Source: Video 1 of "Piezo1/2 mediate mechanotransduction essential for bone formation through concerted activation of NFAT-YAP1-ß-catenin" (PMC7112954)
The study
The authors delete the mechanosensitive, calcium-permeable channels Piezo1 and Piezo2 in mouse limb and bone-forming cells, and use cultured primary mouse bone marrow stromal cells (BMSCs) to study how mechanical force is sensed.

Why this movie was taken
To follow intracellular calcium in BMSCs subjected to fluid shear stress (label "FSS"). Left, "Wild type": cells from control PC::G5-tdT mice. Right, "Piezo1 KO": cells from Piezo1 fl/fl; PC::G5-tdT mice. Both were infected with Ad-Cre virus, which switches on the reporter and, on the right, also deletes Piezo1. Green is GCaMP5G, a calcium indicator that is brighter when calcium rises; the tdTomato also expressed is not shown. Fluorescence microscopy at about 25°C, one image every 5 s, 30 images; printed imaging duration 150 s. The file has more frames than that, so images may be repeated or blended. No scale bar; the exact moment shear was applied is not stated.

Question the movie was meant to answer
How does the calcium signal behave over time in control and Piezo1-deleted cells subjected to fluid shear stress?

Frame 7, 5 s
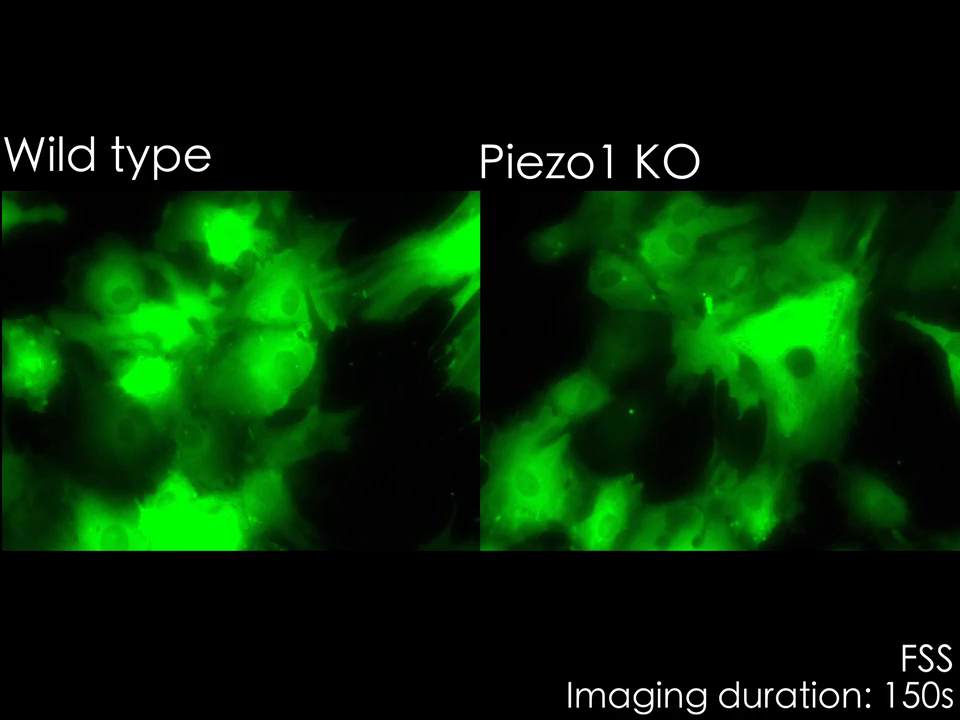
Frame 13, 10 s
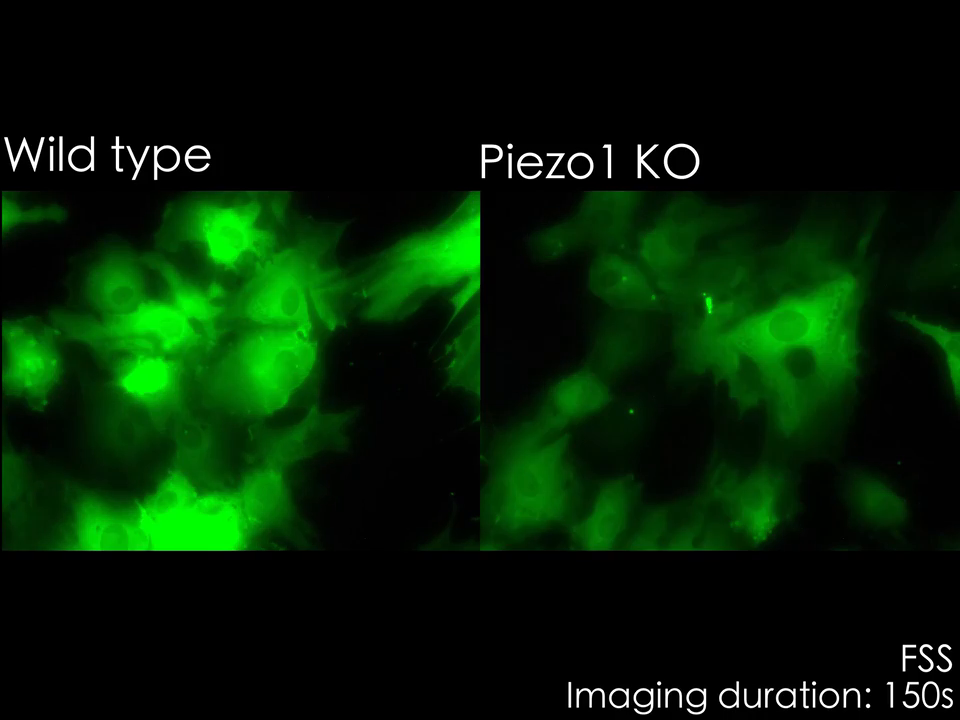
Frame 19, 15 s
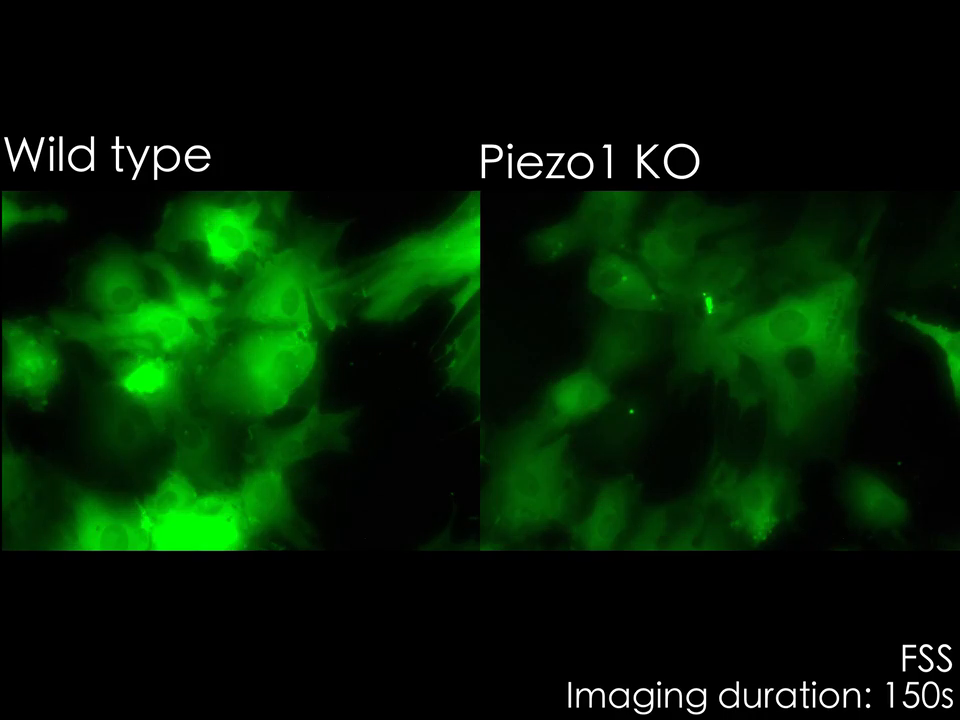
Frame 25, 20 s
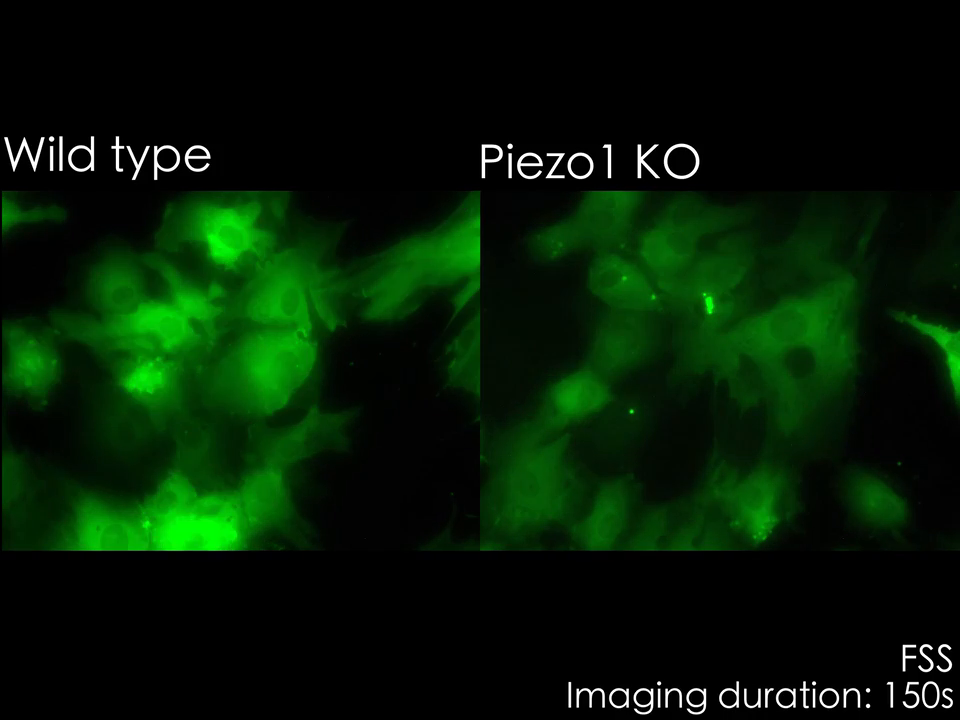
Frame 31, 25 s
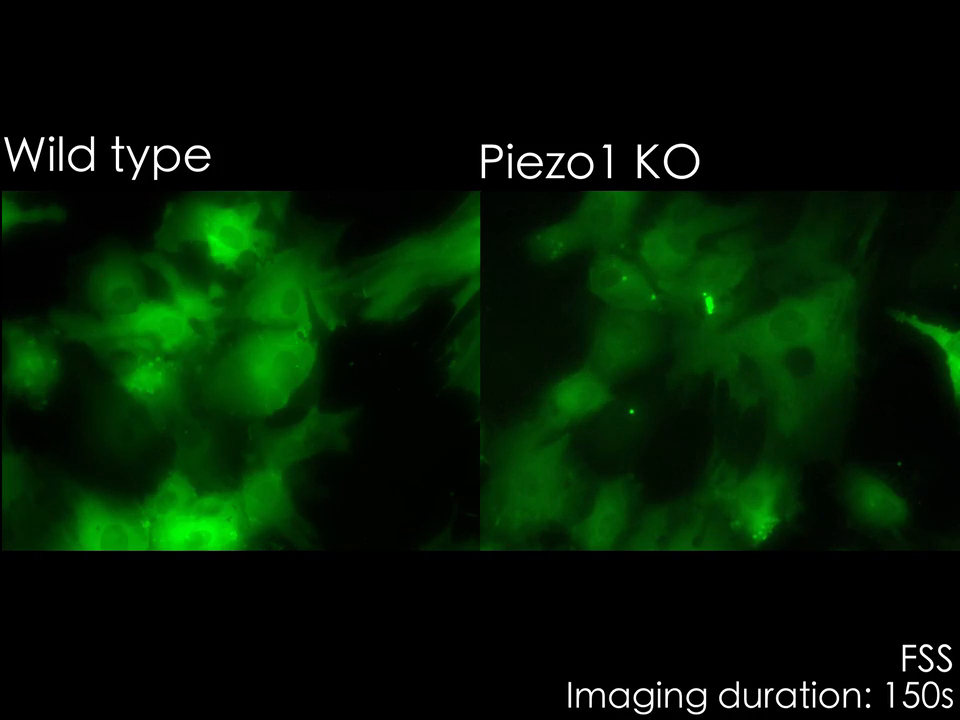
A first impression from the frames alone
Piezo1-deleted cells start the response but lose it within about one imaging interval, while controls take tens of seconds. Seen: most cells of both genotypes brighten in the same image at 5 s. By 10 s unsaturated knockout cells have lost most of their gain, while controls keep most of theirs and decline until about 50 s. Known: PMCA, exchangers and SERCA remove cytosolic calcium, and GCaMP5G off-kinetics are fast compared with this decline. Inference: the quick knockout fall suggests BMSC removal machinery can clear such a load within seconds at 25°C. The slow control tail would then reflect continued entry or release rather than slow pumps. Piezo1 may therefore set how long the signal lasts more than whether it starts. The two fields were probably recorded separately, so a shorter or weaker flow on the knockout could look the same.

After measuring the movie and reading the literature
Calcium signal is briefer without Piezo1 (already plotted)
In one pair of recordings, a field of bone marrow cells lacking Piezo1 brightens with calcium as promptly as a control field but on average loses most of that signal within about 5 to 10 seconds instead of about 20 to 30, a difference the paper's own graph already shows and its text does not discuss.

The deciding tests cannot be run here: there is one field per genotype, no replicate shear movie, no flow log and no block of calcium entry or stores. What follows concerns two fields.

Both fields brighten in the same 5 s image. By 10 s never-saturated pixels keep 0.83 of their gain in controls and 0.33 in the knockout. Counted in tiles, 153 of 175 knockout tiles but 0 of 166 control tiles have lost more than half. Tiles of equal gain still differ, so a larger control load is not the reason. Flow began at most one interval before the 5 s image, and controls keep 0.83 and 0.78 over their first two steps, so its unknown moment does not explain the gap.

Three results limit this. First, the knockout panel drifts: six small spots read a median of 0.87 at 10 s and 1.24 at 20 s. Corrected, knockout retention is 0.47, 0.19 and 0.11 at 10, 15 and 20 s, against 0.83, 0.66 and 0.42; 118 of 175 tiles still lose over half. One spot of six would put the 10 s value at 0.80, near control. Second, cells differ: 4 of 7 knockout areas fall below 0.6 after correction, 3 do not. Third, the knockout field stays above its start, though the correction removes most of its second rise, from 68 tiles to 4. The decay is faster on average, but "within one interval" is too strong.

The cause is untested. Quick clearance with continued supply in controls fits. A shorter flow pulse on the knockout dish fits nearly as well: shear is not described, and in endothelial cells 5 s of shear gives a transient and a minute a lasting rise. Some Piezo1 may also remain after Cre. "Duration more than onset" is weakened by the paper's graph, where the knockout peak is about half of control; the clipped movie hides this. The Yoda1 movie cannot test shear; there knockout cells show no rise above background, consistent with Piezo1 loss.

The kinetics are in print. Fig. 7c plots the fast knockout fall, the slow control fall and their crossing near 35 s, without error bars; the text says only "more robust" influx. Nearest outside work is the Piezo1-then-TRPV4 sequence in endothelium and a Piezo1-independent, TRPV4-dependent flow response in osteoblasts. What remains new is uneven knockout behaviour in one field, too little for a claim.

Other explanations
1. Weaker or briefer flow on the KO dish. For: shear is described only as 'shear force'; loose debris in KO moves between 0 and 5 s, so fluid moved, but for how long is unknown; in endothelial cells 5 s of shear gives a transient and 1 min at the same force a sustained rise (PMC7948745). Against: KO gain in the movie is not smaller. About 0.3.
2. Brightness or display drift in the KO panel. For: spots read 0.87 then 1.24, background rises, 1 of 6 spots would bring KO at 10 s to 0.80. Against: 5 of 6 leave 0.54 or less, and all 6 leave KO below WT at 15 and 20 s. Sole cause about 0.05; it does explain most of the KO re-rise.
3. Saturation or indicator nonlinearity slowing WT. For: 4.9% of WT pixels clip; higher-gain KO tiles decay more slowly. Against: gap persists in unsaturated gain-matched tiles (raw values). About 0.08.
4. Different cell state or density: WT crowded and rounded, KO flatter and lower at rest. Not excluded. About 0.12.
5. Stage drift or focus: shifts at most 0.6 px. KO spots sharpen between 0 and 5 s, so focus may have changed and the KO 0-to-5 s gain cannot be corrected; a focus change alone does not explain a fall that differs between cells.

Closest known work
Nearest: PMC7112954 (source, opened): same data and same kinetics plotted in Fig. 7c. What is left as new is only the uneven KO response between cells and the brightness drift, neither established as biology.
PMC7948745 (opened by passages): endothelial and HEK cells; Piezo1 starts the shear rise and TRPV4 carries the sustained phase. Same: a late phase dependent on Piezo1 activation. Differs: there onset needs Piezo1 (GsMTx4 block), here a KO onset remains. About 10% of HEK cells without Piezo1 gave a 30 s shear spike.
PMC6801562 (opened by passages): MC3T3-E1 osteoblasts still respond to 5 s of flow after Piezo1 knockdown; TRPV4 knockdown abolishes it. Same: Piezo1-independent flow response in bone-lineage cells. Differs: no shortened decay reported in the passages read, so it speaks against a general role of Piezo1 there.
PMC6779475 (opened by passages): Piezo1 knockdown blunts the flow-evoked calcium rise in MLO-Y4 osteocytes; its time course figure was not viewed.
PMC6128688 (not opened, abstract opening): slowly inactivating Piezo1 current in mouse ES cells.

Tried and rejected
Rejected as sole causes: blended frames, saturation and gain, stage drift, exposure change, flow-onset phase within one interval. My first whole-panel means used wrong row limits and are not used. The slow second rise in KO tiles (70 of 190 background-subtracted; 68 of 175 raw) was set aside because the spot correction reduces it to 4 of 175. My earlier statement that no WT step matches the first KO step was narrowed: after correction the KO step (0.47) equals a late WT step (0.48), so only the first two WT steps are compared. Video 2 is not a replicate. Searches showed no paper stating that Piezo1 loss shortens a shear signal in stromal cells, from titles and abstract openings only.

